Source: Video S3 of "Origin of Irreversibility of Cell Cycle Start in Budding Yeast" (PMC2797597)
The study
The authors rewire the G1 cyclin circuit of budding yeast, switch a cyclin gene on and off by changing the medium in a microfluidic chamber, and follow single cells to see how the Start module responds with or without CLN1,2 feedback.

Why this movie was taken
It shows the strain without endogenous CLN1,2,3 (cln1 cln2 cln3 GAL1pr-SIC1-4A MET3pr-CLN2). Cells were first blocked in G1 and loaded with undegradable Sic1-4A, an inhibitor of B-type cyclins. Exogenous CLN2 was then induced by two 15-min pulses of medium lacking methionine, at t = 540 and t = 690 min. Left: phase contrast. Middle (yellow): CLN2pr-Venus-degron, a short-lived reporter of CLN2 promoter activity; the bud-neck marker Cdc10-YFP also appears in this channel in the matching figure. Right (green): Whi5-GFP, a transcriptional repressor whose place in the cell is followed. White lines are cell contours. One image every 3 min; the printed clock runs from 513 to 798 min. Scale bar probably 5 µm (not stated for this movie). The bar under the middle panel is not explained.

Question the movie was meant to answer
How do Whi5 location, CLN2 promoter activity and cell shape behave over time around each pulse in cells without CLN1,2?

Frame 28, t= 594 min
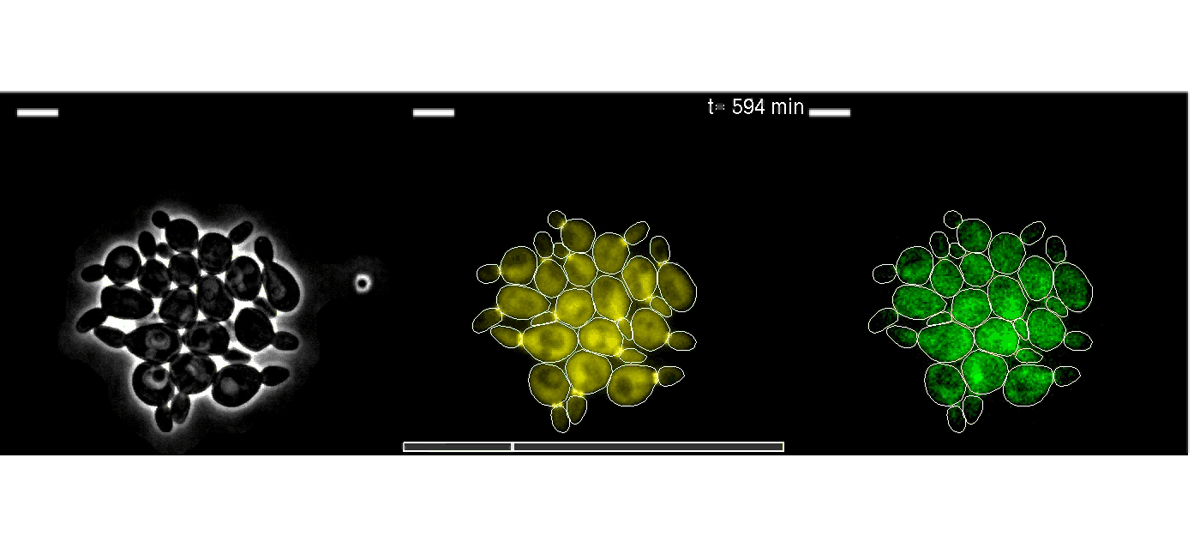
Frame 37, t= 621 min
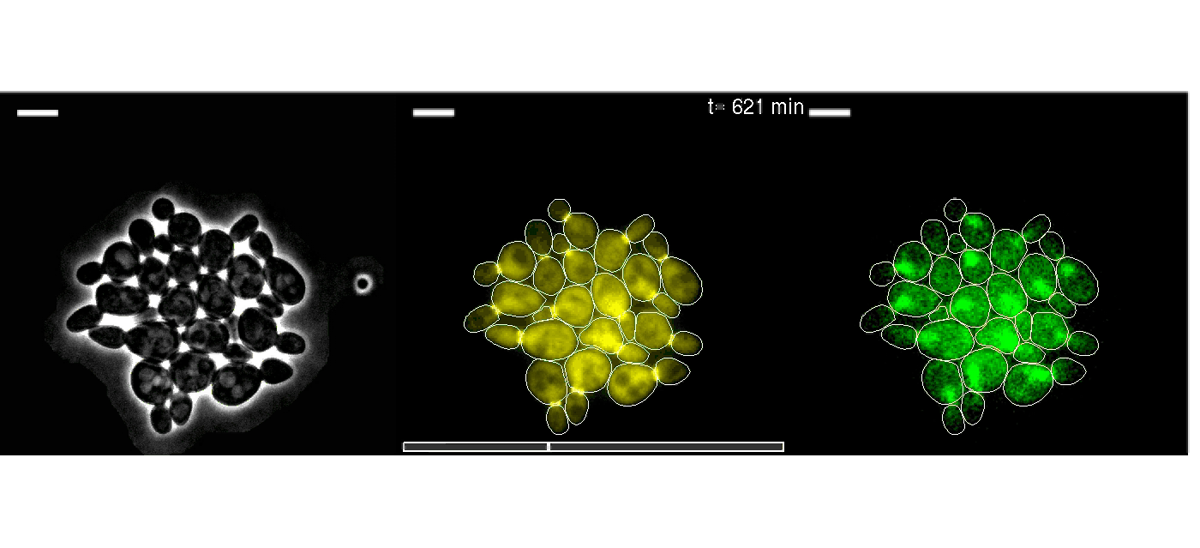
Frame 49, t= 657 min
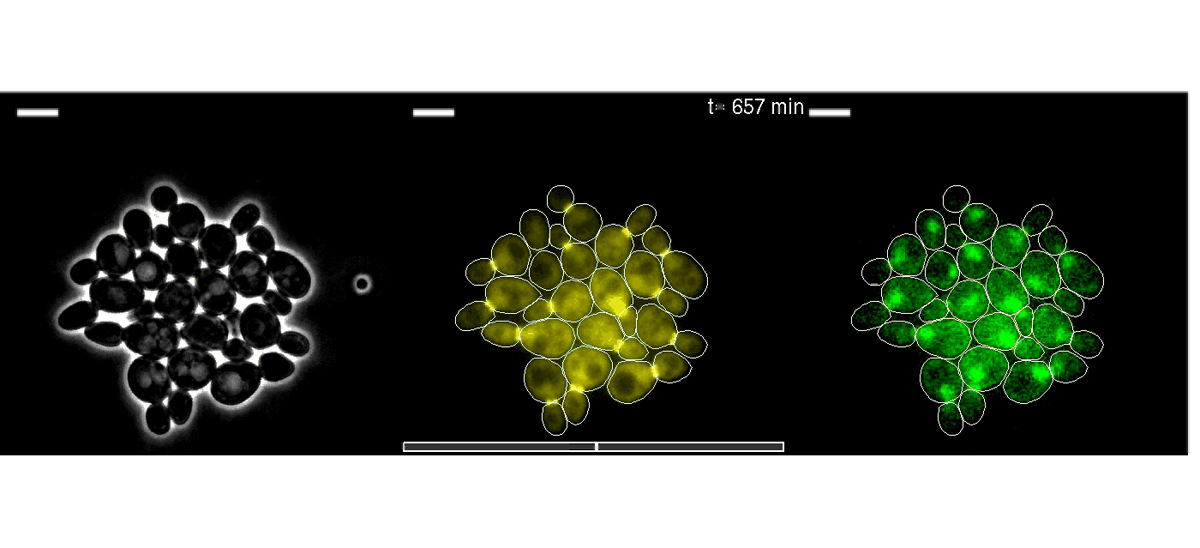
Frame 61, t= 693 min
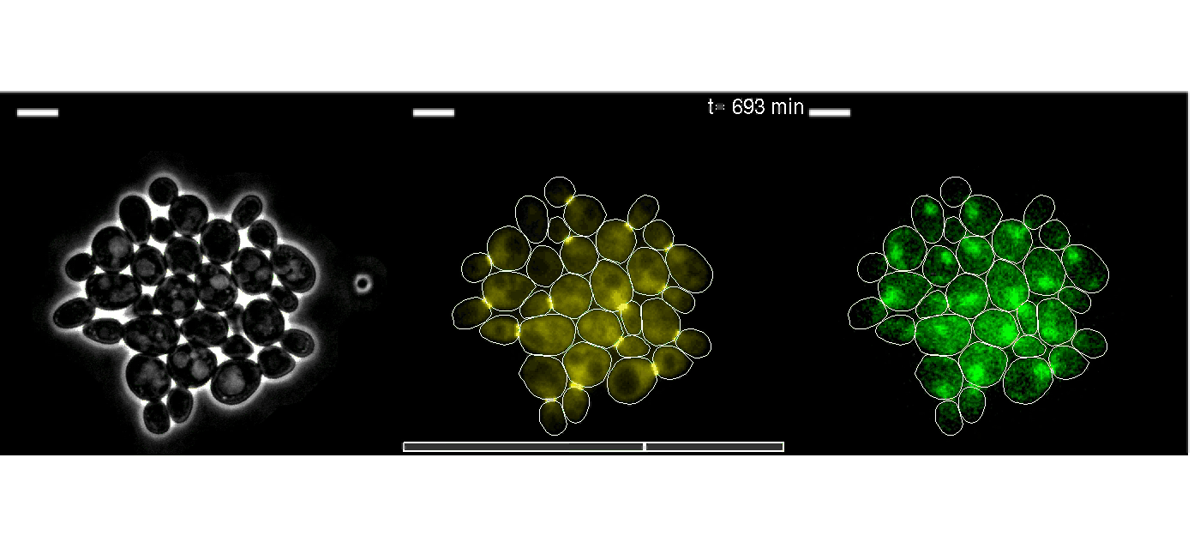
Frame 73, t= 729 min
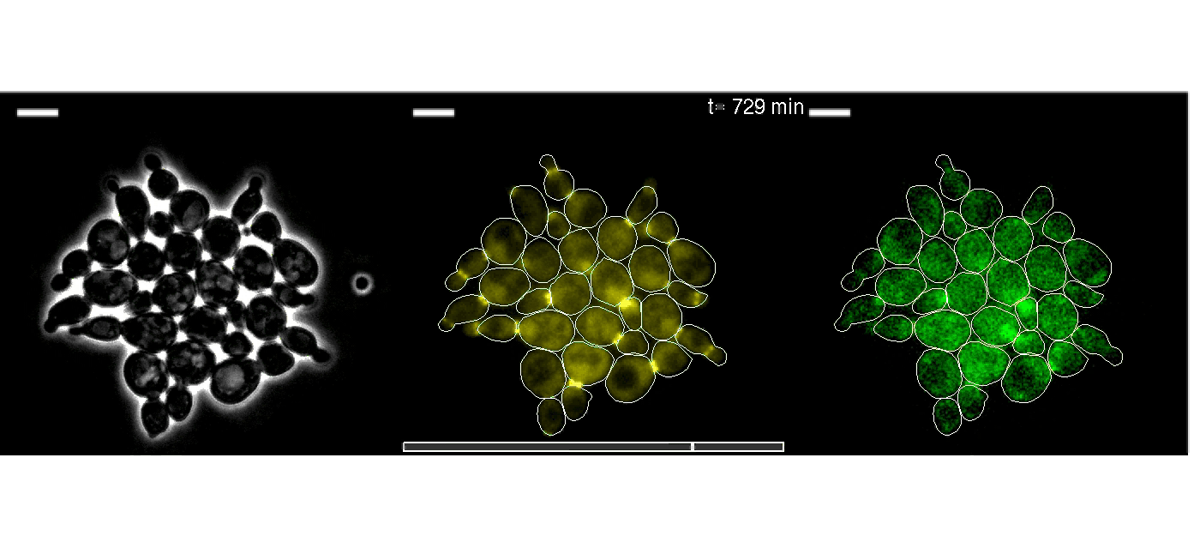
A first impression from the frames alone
One pair keeps Whi5 out about 90 min without CLN1,2, then regains it in mother and daughter together. Seen: while most mothers regain nuclear Whi5 at 597-609 min, this pair stays diffuse until 651 min and shows a spot in both bodies at 654 min. Its bud grows large and oval, nearly as long as its mother, its Venus falls lowest, and by 741 min mother and daughter each carry their own bud. Inference: the pair escaped the Sic1-4A block and completed mitosis. It may also act as an internal control, because Whi5 stayed out long after the pulse without CLN1,2 feedback. B-type cyclin-Cdk could have held it out, so the transience in the other cells may depend on Sic1-4A as well as on missing CLN1,2.

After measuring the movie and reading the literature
One yeast cell escaped the block and divided
In a colony meant to be blocked before DNA replication, 1 of 16 founding yeast cells kept the Whi5 repressor out of its nucleus roughly half an hour to an hour longer than its well-resolved neighbours and then, by every sign visible here, divided, most likely because the block leaked in that cell.

First, what cannot be tested: neither DNA, Sic1-4A nor Clb activity is labelled, so division is read from proxies and its cause is inferred, in 1 of 16 founding cells.

The movie tests whether Start reverses without CLN1,2 when Sic1-4A holds B-type cyclins off. In five well-resolved mothers Whi5 returns at 597-627 min, and buds stop at 0.28-0.50 of the mother's area in 10 measured pairs.

One pair near the upper left differs. It loses Whi5 and buds with the rest, but Whi5 stays diffuse through 651 min and appears at 654 min in mother and bud together. The Cdc10 ring falls from 60 to background while 9 of 9 scorable neighbours keep theirs. Of 14 small bodies, only this bud shows a spot well inside. Its area reaches 0.87 of the mother's at 654 min. After the second pulse mother and daughter each bud; both new rings fade as Whi5 returns, at 762-765 and 792 min. Lateness alone is not decisive, since an automatic score puts five low-contrast mothers at 636-657 min. The abrupt return in both bodies with ring loss is.

The best explanation is escape from the Sic1-4A block. Released cells in Video S1, without Sic1-4A, show the same signature. That Clb-Cdk held Whi5 out is inference. It is helped by the CLN2 reporter: mother plus bud total fell to 0.75 between 612 and 651 min with Whi5 still out, within the 0.66-0.88 of 10 neighbours, so dilution does not explain it. Against this, the bud's own mean peaked late and fell only to 0.93. Return took 114 min against 60-80 in the paper's control, suggesting reduced rather than absent Sic1-4A. The mother's second return, about 102 min, does not fit simple dilution.

The suggested internal control is already in the paper: Fig 4D,H,L shows cells without Sic1-4A finishing a cycle with late Whi5 return, credited to Clb-Cdk. The pair does not weaken the paper's conclusion, because Whi5 still returns without feedback. No plotted trace in Fig 4E looks like it, and sampled frames of Video S4 showed no such pair. PMC3794861 independently reports Clb5/6 helping to exclude Whi5 when Cln1,2 are absent.

Value: one clean leak in the block that I did not find reported, and a reminder to score nuclear division when using Sic1-4A. The biology is known.

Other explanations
1. Long-lived MET3-CLN2 activity, no escape: about 4%. For: continuous CLN2 keeps Whi5 out and enlarges buds (Figs 4C, 6B); the bud's Venus peaks late (627 min). Against: oval bud, ring loss, nucleus in bud, total Venus falling.
2. Nucleus slipped into the bud without division: about 1%. Against: spots in mother and bud in the same frame and both rebud. A histone marker would settle it; none exists here.
3. Bleed-through of Venus or Cdc10 into green: about 1%. It likely makes the edge signal in other buds, but this pair's spots appear while its ring and Venus fall, and lie inside the cells.
4. Tracking error, contour swap, focus jump: under 1%. Neighbours keep steady spots and rings in the same frames; frames 44-53 show no repeat or splice.
Within escape: complete loss or non-expression of SIC1-4A instead of a low dose, perhaps 20%. The slow first cycle speaks against it, the control-like second cycle of the daughter does not.

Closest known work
PMC2797597 (opened): nearest. The no-Sic1-4A strain gives late Whi5 return and division, credited to Clb-Cdk. Different here: one cell inside the blocked colony does it, later (114 min). What is left as new is only that leak and its timing.
PMC3794861 (passages opened): Clb5/6-Cdk1 contributes significantly to Whi5 nuclear exclusion when Cln1,2 are absent. Same idea; there degradable Sic1 in cycling cells, no Sic1-4A block.
PMC2627923 (passages opened): CDK sites are needed for Whi5 export; Whi5 is cytoplasmic in budded cells and nuclear in cells just exiting mitosis. Gives the normal pattern; no Sic1-4A.
PMC4943722 (passages opened): nothing on Sic1-4A escape in those passages; cites Amon 1993 on G2 cyclins repressing G1 cyclins.
Searches found no paper on cells leaking through GAL-SIC1-4A with Whi5 followed; open titles and abstracts only.

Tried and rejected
Automatic half-re-entry times put five other mothers at 636-657 min; I do not trust them (low contrast, near saturation), but they mean lateness alone does not single out this pair. Small-bud index is unreliable (neck bleed-through). Dilution as the cause of the pair's Venus fall was tested with mother + bud totals and is not sufficient. Ring loss alone is not proof: several other pairs' first-ring readings drop after about 715 min as second buds form, so first-cycle comparison was limited to 600-700 min; second-cycle rings of other pairs were not measured. No other bud had its own interior spot before pulse 2. In Video S4 no round-budded pair with Whi5 back in both bodies was seen; green spots in its long buds coincide with Cdc10 bands. First numeric script failed, rerun in a check.

